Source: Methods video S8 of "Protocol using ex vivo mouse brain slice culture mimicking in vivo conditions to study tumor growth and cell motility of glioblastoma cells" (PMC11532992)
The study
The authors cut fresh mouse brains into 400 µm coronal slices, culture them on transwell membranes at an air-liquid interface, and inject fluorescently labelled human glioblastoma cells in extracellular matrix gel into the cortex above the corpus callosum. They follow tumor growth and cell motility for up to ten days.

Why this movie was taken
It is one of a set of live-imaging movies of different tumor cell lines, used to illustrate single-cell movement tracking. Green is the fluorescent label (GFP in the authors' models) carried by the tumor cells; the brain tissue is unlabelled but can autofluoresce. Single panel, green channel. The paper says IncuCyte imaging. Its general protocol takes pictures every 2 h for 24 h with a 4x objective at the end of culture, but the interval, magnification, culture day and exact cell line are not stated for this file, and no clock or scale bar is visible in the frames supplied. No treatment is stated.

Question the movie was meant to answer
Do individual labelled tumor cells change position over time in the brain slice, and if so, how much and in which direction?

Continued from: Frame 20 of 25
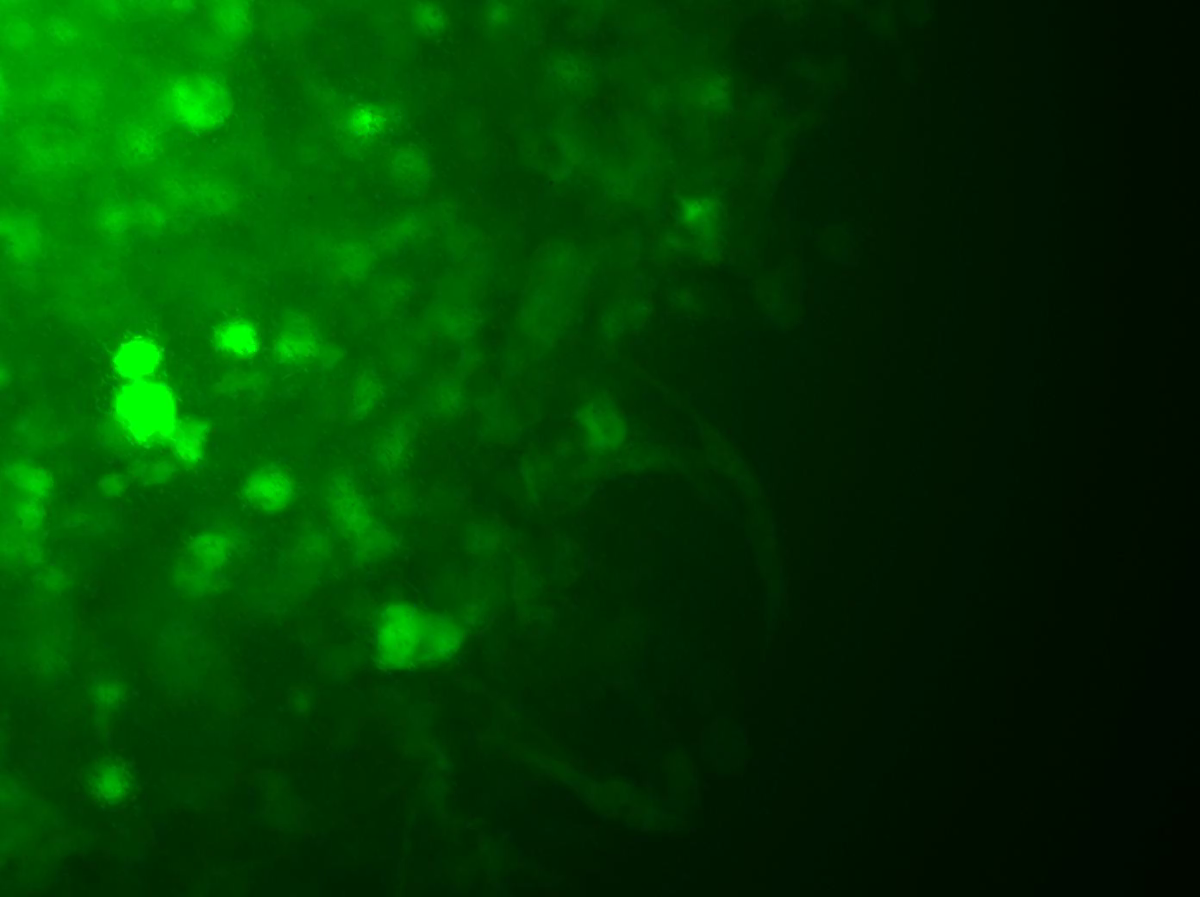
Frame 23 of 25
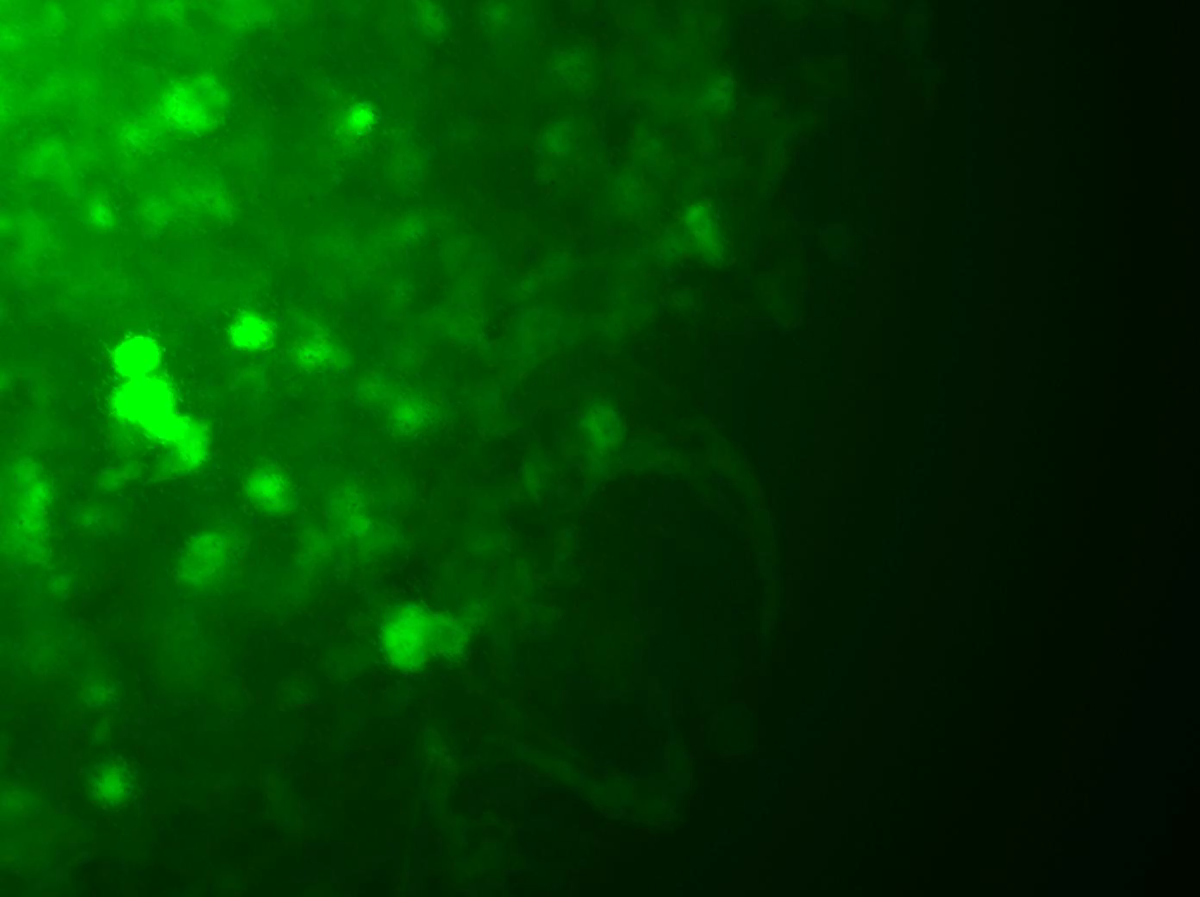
The largest tumor cell is again pushing cytoplasm toward the dimmer cell beside it. A bright lobe grows steadily until it overlaps that neighbor, while the main body stays close to the oval cell, so this is extension without a clear advance. Actin-driven protrusion along a contact is likely, although the saturated GFP and overlapping depths leave the boundary between the cells uncertain. The dimmer cell sends a thin process sideways from the contact.

The small bright cell shifts about a third of its width toward the sparse side, and its fainter neighbor moves about half a width in broadly the same direction, while the largest, oval and nearby round cells hold position. The fainter cell has now kept this general direction for several frames, the most persistent movement so far.

In the two-lobed body, one lobe rounds up as the other dims. These separate behaviors favor two touching cells, which weakens my earlier front-to-rear contraction account. The faded far tip of the outlying spindle cell becomes distinct again and lengthens, and the band joining it to the sparse-edge cell brightens further. Changes confined to parts of these structures fit labelled living processes better than a fixed autofluorescent vessel, although a local change of depth could add to them. No division is visible.

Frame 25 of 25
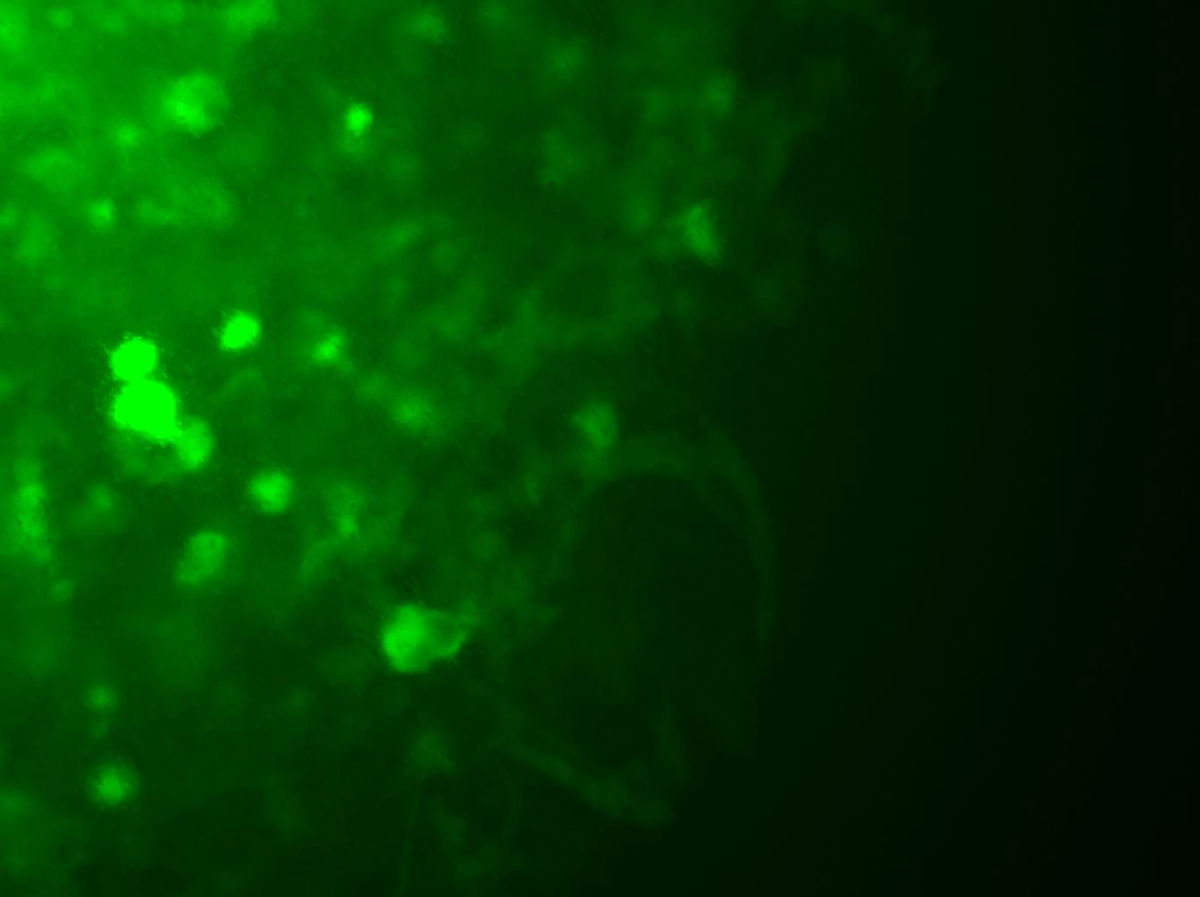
The largest tumor cell partly withdraws the lobe it had pushed over the dimmer cell. The lobe narrows and a short point remains toward the contact, while the body becomes rounder and does not advance, so this extension ends mostly as shape change, probably through cortical contraction. The dimmer cell becomes rounder and its thin sideways process gives way to a faint, broad veil, possibly a spread lamella or a deeper cell.

The small bright cell reverses, moving back toward the group by about a quarter of its width. Its fainter neighbor shifts the opposite way and becomes more compact, so shared drift cannot explain both movements; over the second half of the movie this faint cell has travelled more than one cell width. In the two-lobed body, the dimmer lobe now has a brighter rim and a point toward the sparse side, but the pair barely advances.

The outlying spindle cell keeps its course, with its tip still extended and its link to the sparse-edge cell still bright. Across the movie, individual cells do move, mostly in steps below a cell width; many steps are reversed, but in a few cells they add up to a width or more. The direction is not common to all cells, and no clear division is visible.

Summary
GFP-carrying glioblastoma cells in living brain slice polarize, extend a protrusion, fill it with cytoplasm and contract, but often retract before advancing. Actin and actomyosin probably drive this, though neither is labelled. The interval is unstated, so times are frame numbers.

In frames 1–2, cells spread, round up and become angular with little net movement; the overall brightness change there is only a change of display contrast. Independent shape changes and displacements emerge by frame 5, and extend-and-fill steps by frame 8. By frame 14 the largest cell has moved into apparent contact with its dimmer neighbor, then stays nearly in place. The two-lobed body, probably two cells, creeps toward the sparse side and stalls near the end. The once-forked cell vanishes between frames 17 and 18, and the outermost faint cell between 19 and 20. From frame 14 a faint cell beside the small bright one makes the most persistent advance. In frames 20–25 the largest cell extends and partly retracts a lobe, and the small bright cell advances and partly reverses. I saw no clear division.

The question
Yes, partly answered: some individual cells change position. Between frames 1 and 25 the small bright cell and the two-lobed body each shift about one of their own widths toward the sparse side. The faint cell beside the small bright one first drifts back slightly, then travels roughly one and a half cell widths between frames 14 and 25. The largest cell and a nearby round cell end almost where they began, and a large cell in the deposit shifts away from the sparse side by over half its width, so whole-slice drift cannot explain everything. Frames 1, 5, 14, 20 and 25 show this best.

Direction is mixed, though several of the clearest movers go toward the sparse side. Overlapping depths make identities uncertain. Without interval or scale, speed cannot be given, and long-distance invasion is not shown.

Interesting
1. Protrusions and shape changes greatly outnumber lasting advances. In human glioblastoma slices, migrating cells likewise pause to probe and then move in bursts, passing stationary cells [PMC6301947]. Front adhesion or confinement, more than protrusion itself, may limit movement here. The pattern is clear; the cause is a guess. Imaging F-actin, myosin and focal adhesions while changing matrix stiffness or blocking integrins would test it.

2. The two-lobed body advances about one width without separating, which could mean paired migration through cell contact. I am moderately confident of two cells and unsure of coupling; incomplete division or local tissue flow could look similar. Nuclear and membrane labels, N-cadherin disruption and fiducial marks in the tissue would separate these.

3. Faint curved bands border a cell-poor area. The outer one keeps its course, but its far tip fades through the middle of the movie and is extended again from about frame 20. A thin inner band, already faint by frame 8, brightens from about frame 17 until it joins the outer one to a sparse-edge cell. This favors labelled tumor processes, perhaps following a vessel or tissue border, over fixed autofluorescence; a local change of depth remains possible. Confidence is moderate. Vessel staining, z-stacks and an uninjected control slice would test this.

